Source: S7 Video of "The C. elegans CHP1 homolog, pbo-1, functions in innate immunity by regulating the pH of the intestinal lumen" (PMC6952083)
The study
The authors feed living C. elegans a pH-sensitive dye, film the intestine, and test how a mutation in pbo-1 and feeding on pathogenic bacteria affect intestinal pH and survival. PBO-1 is a calcium-binding protein thought to act on Na+/H+ exchangers.

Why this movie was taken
It is one of a set comparing wild-type and pbo-1 worms on different bacteria. It shows one freely moving pbo-1(sa7) mutant fed the pathogen Enterococcus faecalis (about 24 h in the methods) and the dye KR35. KR35 is strongly fluorescent when acidic and non-fluorescent when deprotonated. Single-channel fluorescence is shown in rainbow false colour: black/dark blue is lowest, red highest. Filmed on a stereomicroscope at 10 frames per second; the clip is about 30 s. No clock or scale bar is seen in the frames supplied. Earlier work with KR35 described rhythmic pH changes linked to the defecation cycle, roughly every 50 s in wild type on harmless E. coli.

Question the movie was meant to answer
Where along the intestine is the dye signal, how bright is it, and does its distribution or brightness change during the clip?

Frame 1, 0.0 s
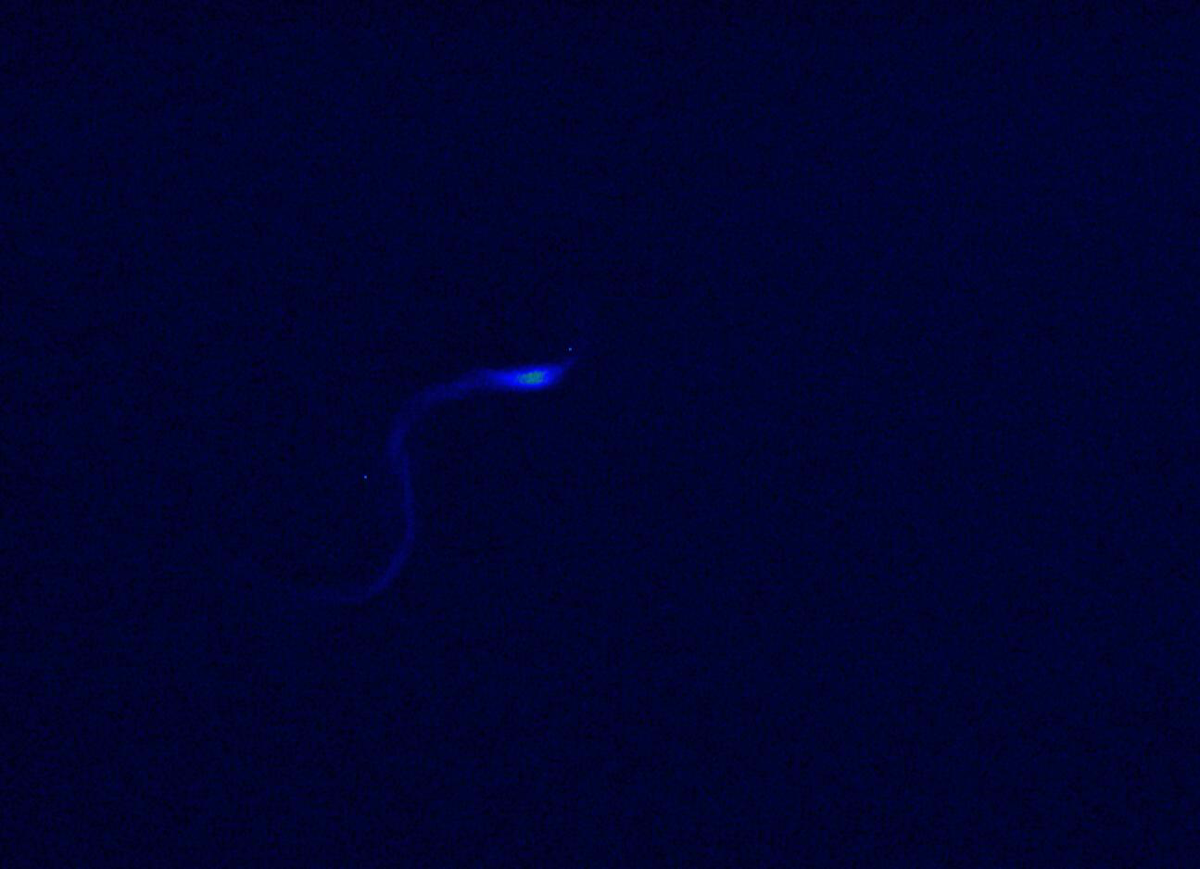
The C. elegans intestine is a tube of 20 epithelial cells around a single lumen, running from the pharynx to the rectum. Its cells move protons across their apical and basolateral membranes. In wild-type worms on harmless bacteria, calcium waves in these cells pace the defecation cycle. The lumen is usually most acidic posteriorly, and acidity briefly reaches the anterior gut once per cycle. PBO-1 probably supports the Na+/H+ exchangers that move these protons, so this mutant on E. faecalis tests whether the pH pattern is lost or fixed in place.

At the start, this worm holds its strongest acid signal in one short segment near one end of the gut. KR35 peaks there at a mid-scale level, then fades along the rest of the sinuous intestine to barely above background. That bright end is probably the anterior intestine just behind the pharynx, because only a trace of signal extends beyond it, but the head itself is not visible and movement will have to confirm it. The gradient suggests local acidity, though more dye pooled in a wider stretch of lumen could contribute. One frame cannot tell a lasting acidic zone from a passing phase of the cycle.

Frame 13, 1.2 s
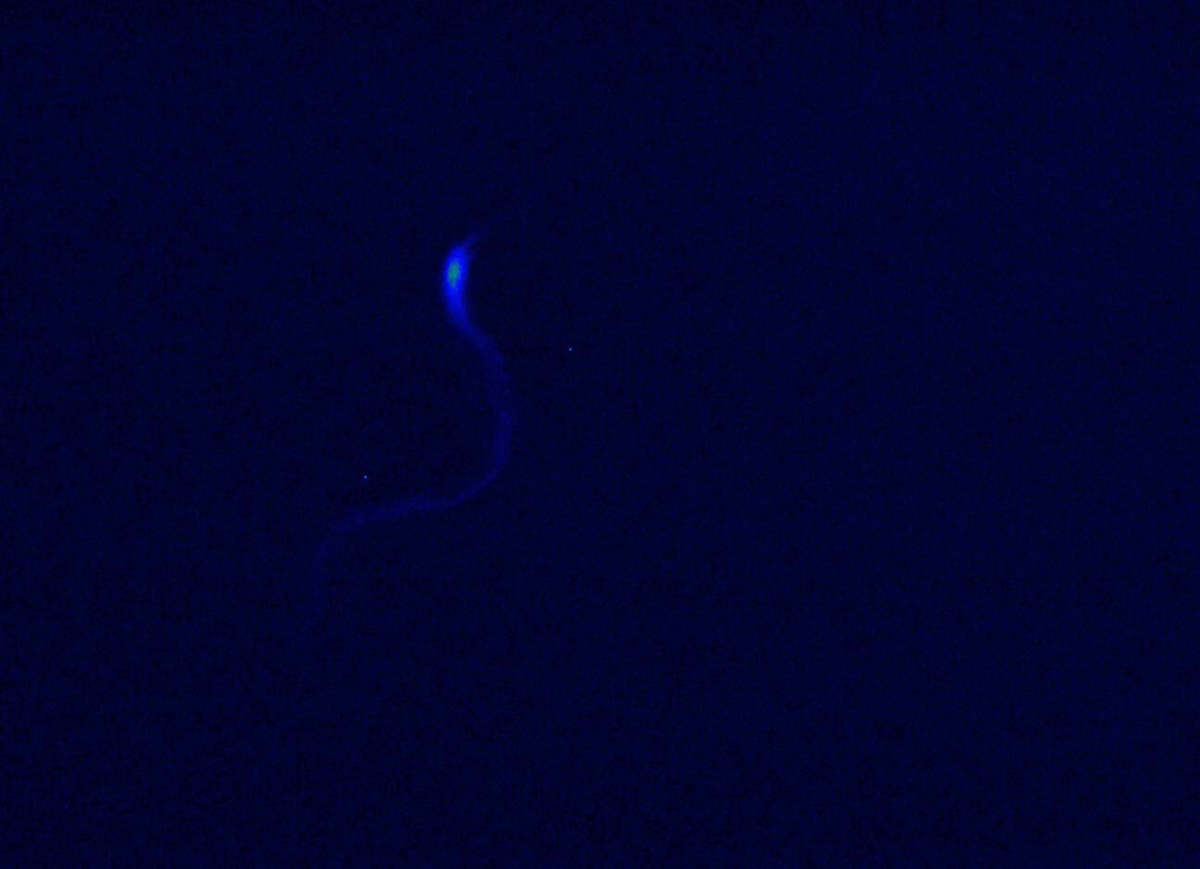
The worm is moving forward, which supports reading the bright end as the anterior intestine. Bends form at that end and pass back along the body toward the dim end as the bright end swings from one side to the other. This is what forward locomotion produces, when motor neurons alternate contraction of dorsal and ventral body-wall muscle from head to tail. The faint, tapering extension ahead of the bright segment is probably the pharynx and head, carrying little dye signal.

The gut is carried along passively, and its pH pattern does not visibly change. KR35 stays concentrated in the same anterior segment through the swings, with only weak signal behind it. Its peak dips briefly and recovers during a fast swing that smears the image, so this is not evidence of a pH change. Bending therefore does not displace the acidic zone, but 1.2 s is a small fraction of a normal defecation cycle, too short to tell a lasting zone from a passing phase.

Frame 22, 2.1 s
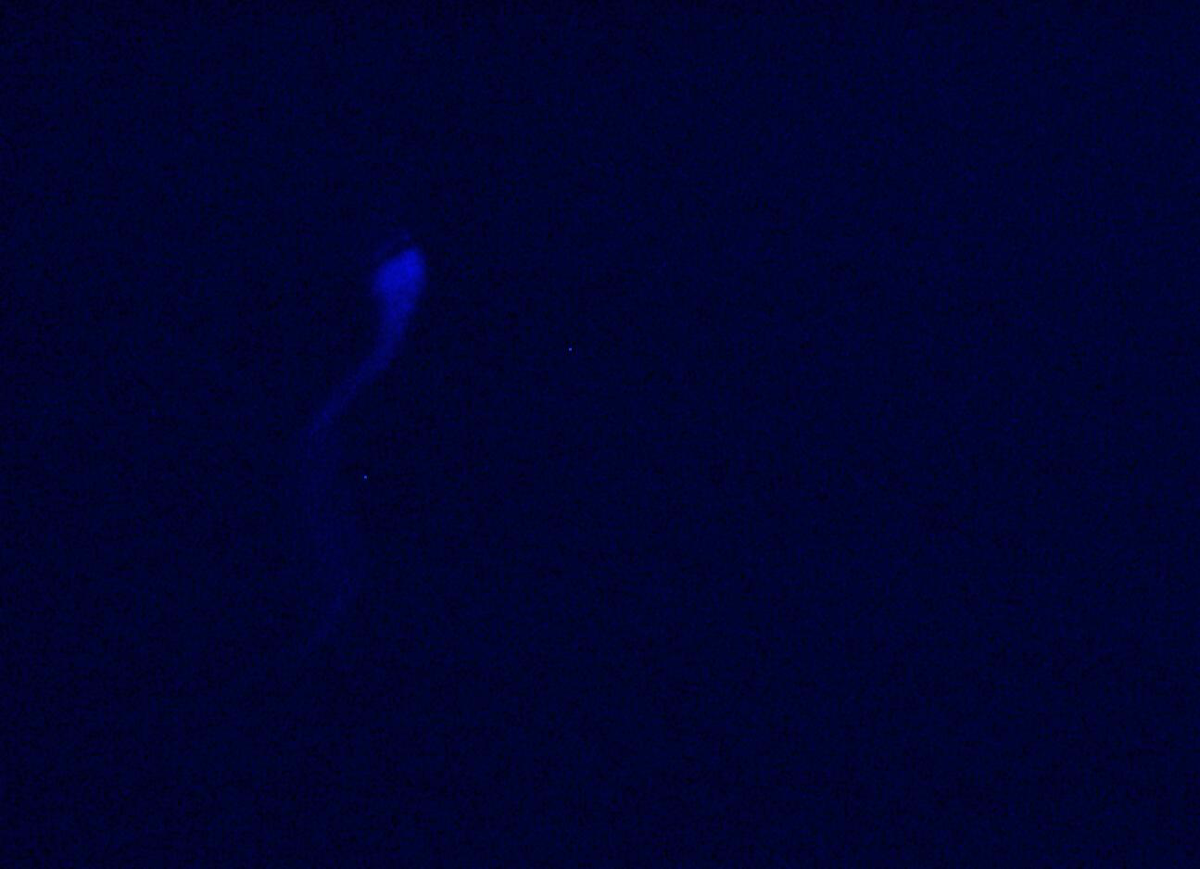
The worm keeps crawling forward, which strengthens the reading of the bright end as anterior. Until 1.8 s the anterior gut pushes ahead and curves to one side, while the body behind slides through bends that stay nearly fixed on the substrate. Crawling worms do this when bending waves travel tailward about as fast as the body advances, so body-wall muscle is still working well in this mutant on E. faecalis.

KR35 stays at its mid-scale peak in the same short anterior segment until 1.8 s, so the acidic zone travels with the tissue and does not spread back along the gut. The drop in peak signal by 2.1 s is probably not a loss of acidity. The whole worm jumps back too fast for crawling, probably because the plate was moved, and its image smears, spreading the same signal over a wider area. Whether the peak returns once the motion stops will test this.

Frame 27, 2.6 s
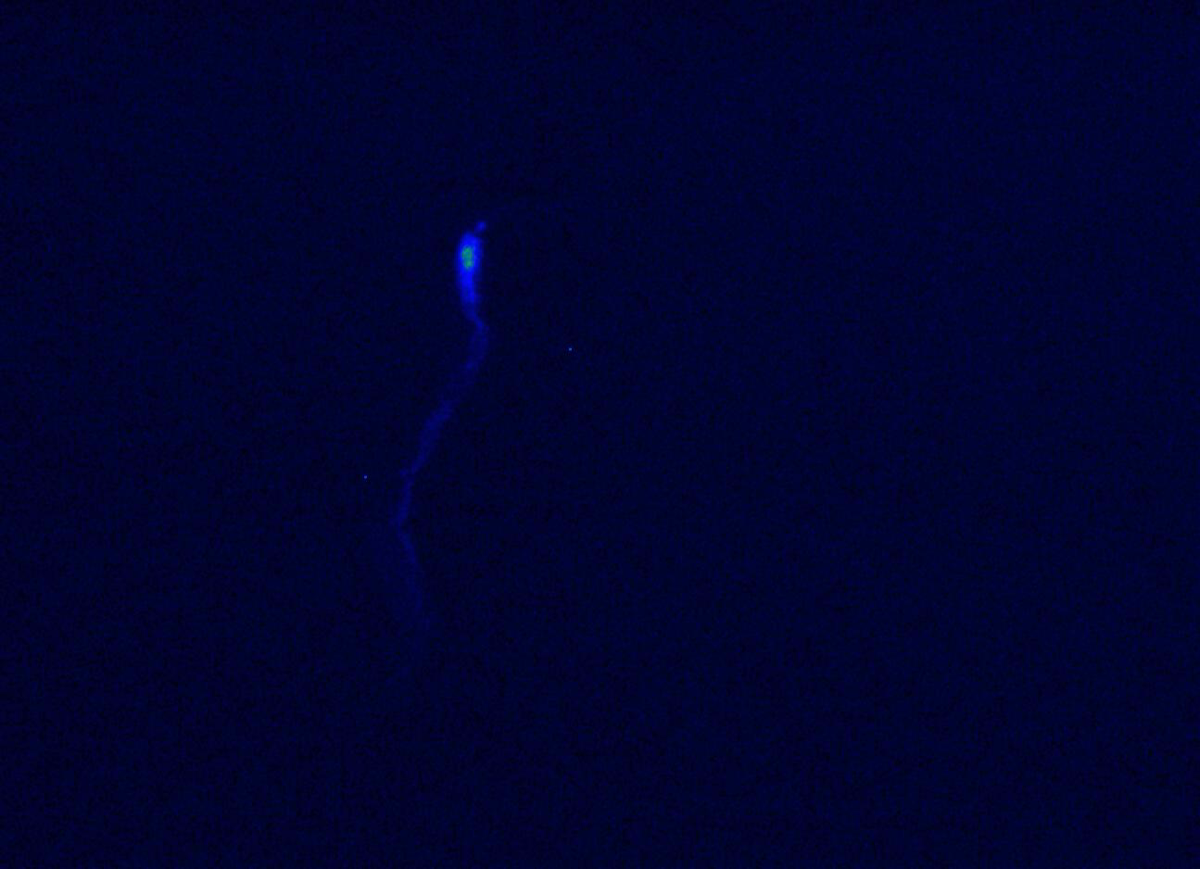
The anterior intestine has kept its acid zone, which settles the test set at 2.1 s. Once the worm's image sharpens at 2.3 s, KR35 is back at its mid-scale peak in the same short segment. It dims again at 2.5 s, when the whole worm is displaced with its posture nearly unchanged, and recovers by 2.6 s. Losing and restoring acidity twice within half a second, each time in step with a smeared image, is implausible, so these dips come from motion, probably of the plate.

A small spot of KR35 now stands just ahead of the bright segment, separated by a dimmer, narrower gap. It is probably dye in the back of the pharynx, with the pharyngeal-intestinal valve between, which would fit the anterior reading. Behind the acid zone, signal drops to a faint thin line, probably a narrow lumen holding little protonated dye. No acid spreads backward, but 2.6 s still cannot separate a lasting zone from a phase of the cycle.

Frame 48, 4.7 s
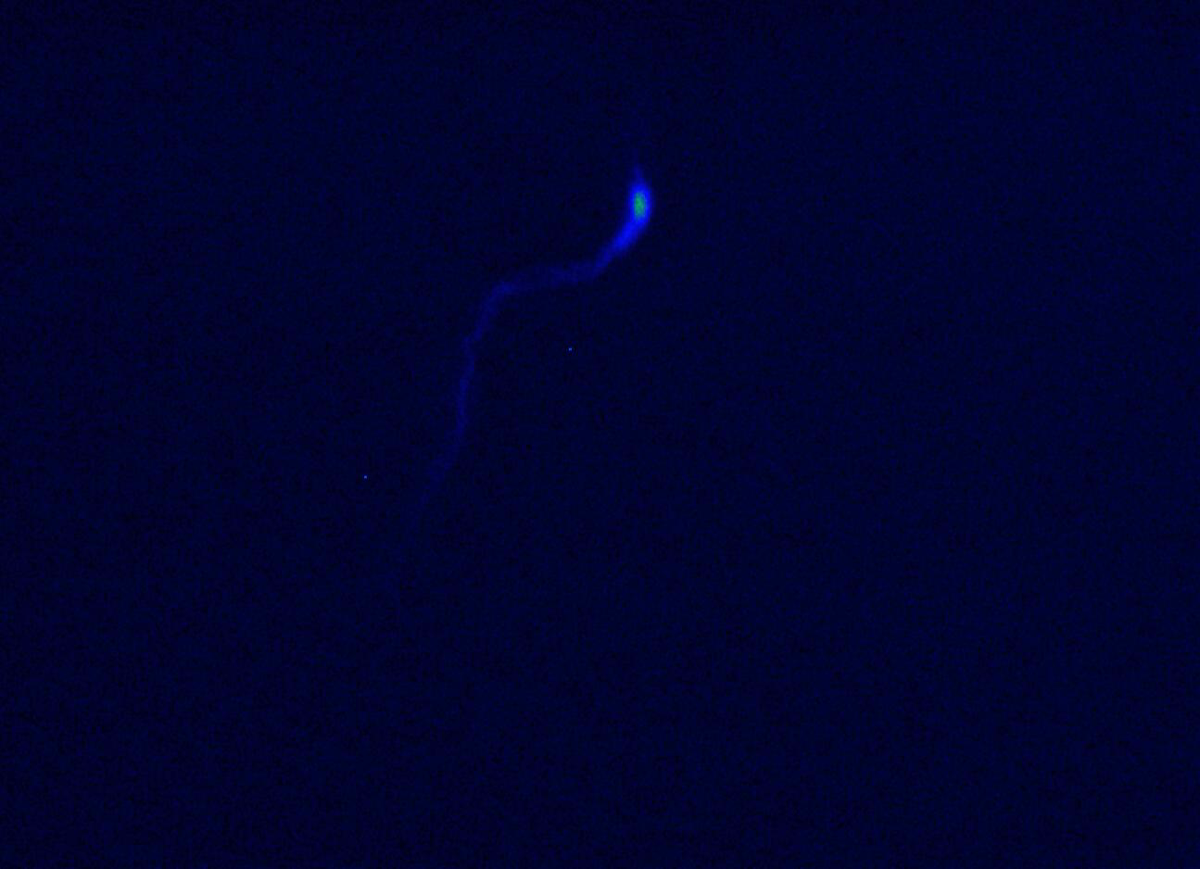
The mutant briefly stalls, then resumes vigorous crawling, and its anterior acid zone stays put throughout. By 3.0 s the whole worm has been displaced backward with its bends largely preserved, probably by another plate movement, though a short reversal is possible. From 3.6 s the head end turns sharply to one side, then bends the other way by 4.7 s, while the gut behind follows through the first bend. Alternating dorsal and ventral body-wall muscle contraction explains this, and shows the motor circuit still working.

KR35 keeps its mid-scale peak in the same short segment, with a faint gut behind, even as that segment curves strongly. Bending therefore neither empties the zone nor pushes protonated dye tailward. The small spot ahead stays distinct to 3.3 s, then merges into a taper, more likely through motion blur than dye flow. At 4.7 s, about a tenth of a normal cycle, stable acidity is still compatible with either a lasting zone or a slow phase.

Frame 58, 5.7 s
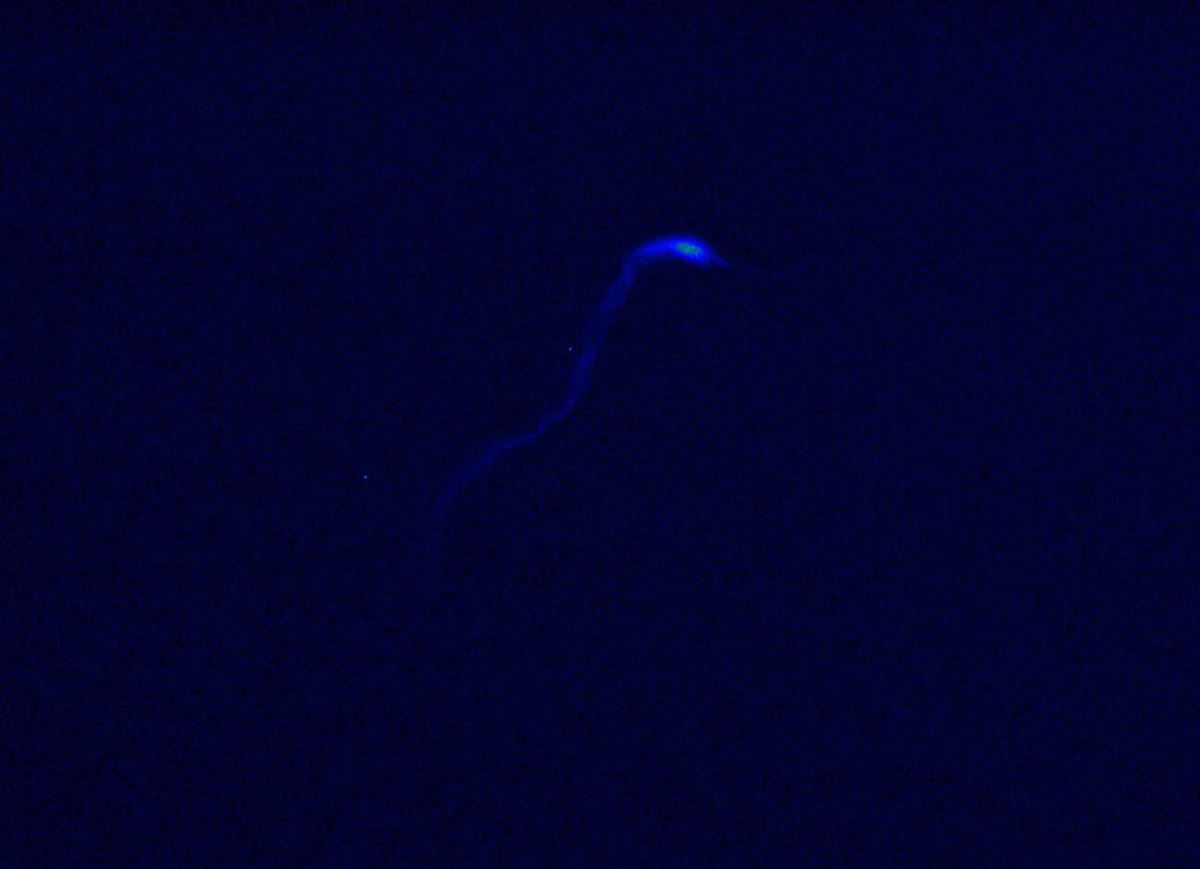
The mutant advances until about 5.0 s as its head end straightens, then bends sharply to the opposite side by 5.7 s, with the gut behind entering a smoother S-curve. Muscle on one side of the head and neck is probably contracting while the other relaxes, continuing the alternation behind its crawling. Between 5.0 and 5.4 s most of the worm also shifts backward with smearing. This is probably plate movement again, but no clear substrate landmark rules out a brief reversal.

The anterior acid zone persists through this turn. KR35 dims most at 5.1 s, when the whole image is doubled, and again at 5.4 and 5.6 s, when only the swinging head end is smeared. It recovers between these frames and by 5.7 s. The small spot ahead is distinct again at about 5.0 s, supporting blur rather than dye flow as the cause of its earlier merging. The gut behind stays dim, with no backward spread of protonated dye, so neither bending nor forward movement visibly mixes the lumen contents between these regions.

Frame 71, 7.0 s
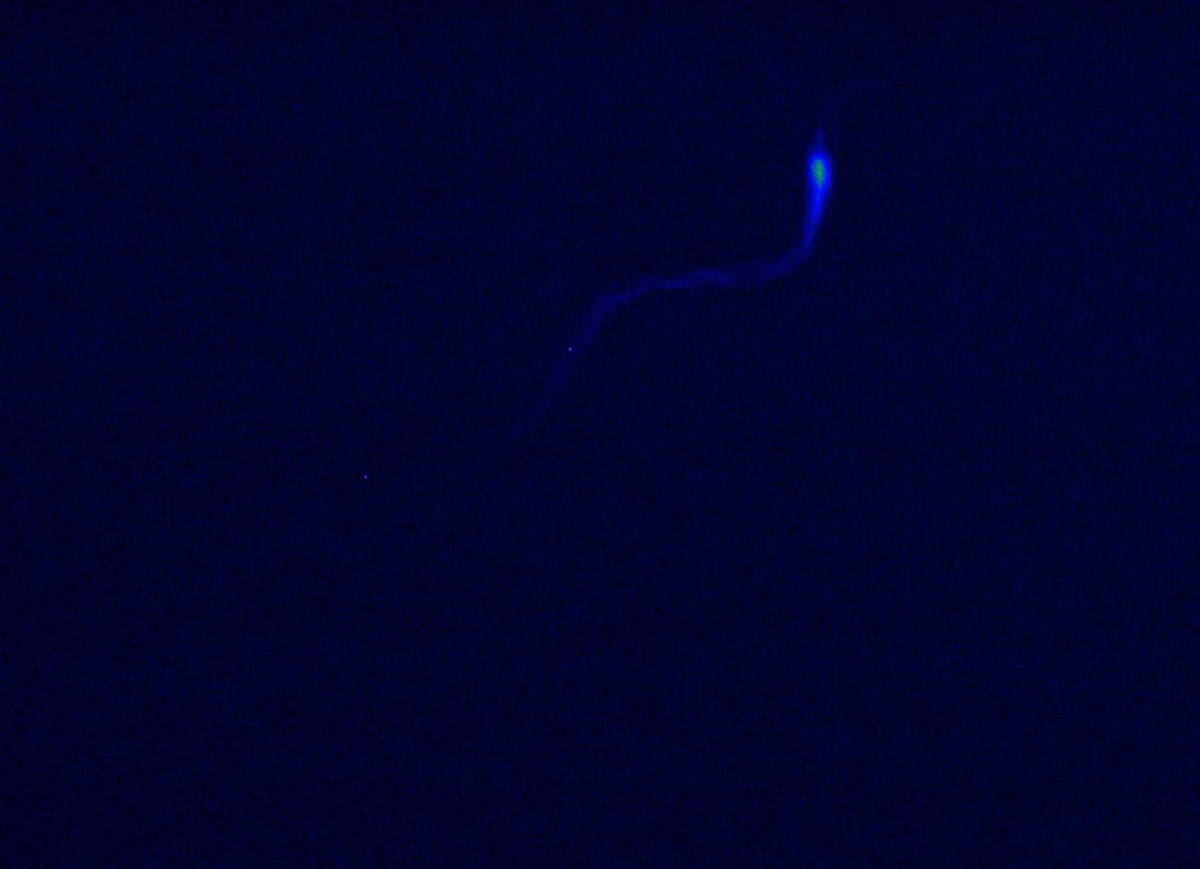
The mutant makes an uninterrupted run of forward crawling. Its head end straightens by 6.1 s, then bends to the opposite side from 6.4 s, until the anterior gut stands almost perpendicular to the gut behind it by 7.0 s. The body follows through the earlier bend. Neck muscle probably switches its contracting side in about half a second, and the bend then travels tailward. A barely detectable trace ahead of the gut may be the head already starting the next turn.

The anterior acid zone keeps its place through this reversal of curvature. No whole-worm jump occurs here, and KR35 shows no dip, which supports motion as the cause of the earlier ones. The peak is slightly higher from 6.4 s, but only returns to the earlier mid-scale level, probably because the image is sharper, so it is no evidence of further acidification. The gut behind remains faint, with no spread of protonated dye over about a seventh of a normal cycle.

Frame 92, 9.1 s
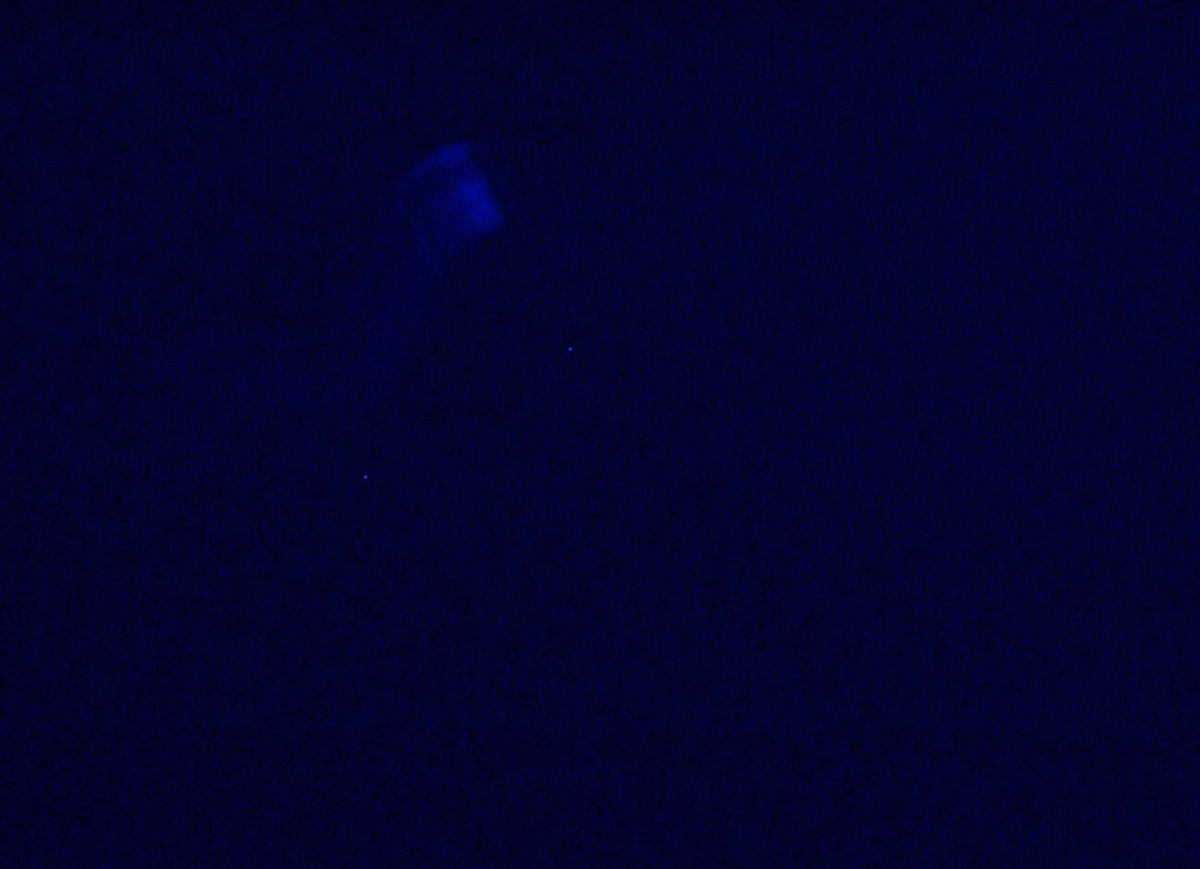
The mutant keeps crawling forward until about 7.5 s. Its anterior gut turns along the path marked by the faint trace at 7.0 s, which supports reading that trace as the head leading the turn. The body behind follows into the bend, as expected when body-wall contraction passes from neck to tail.

From 7.6 to 8.8 s the whole worm jumps repeatedly while keeping its S-shape, ending well behind where it was by a large part of its visible length. Crawling would have to pass bends along the body to cover that distance, so the plate was probably moved to re-centre the worm.

The anterior acid zone survives these moves: KR35 weakens at 7.6 to 7.8 s and 8.1 to 8.6 s, when the image smears and the gut tip touches the edge of the field, but is back near its mid-scale peak at 7.9 and 8.8 s. The deep drop at 9.1 s is probably blur too, since the signal is spread into a broad patch sideways to the gut, wider than any lumen. Recovery in a sharp image would confirm this; for now, 9.1 s cannot be used to judge pH.

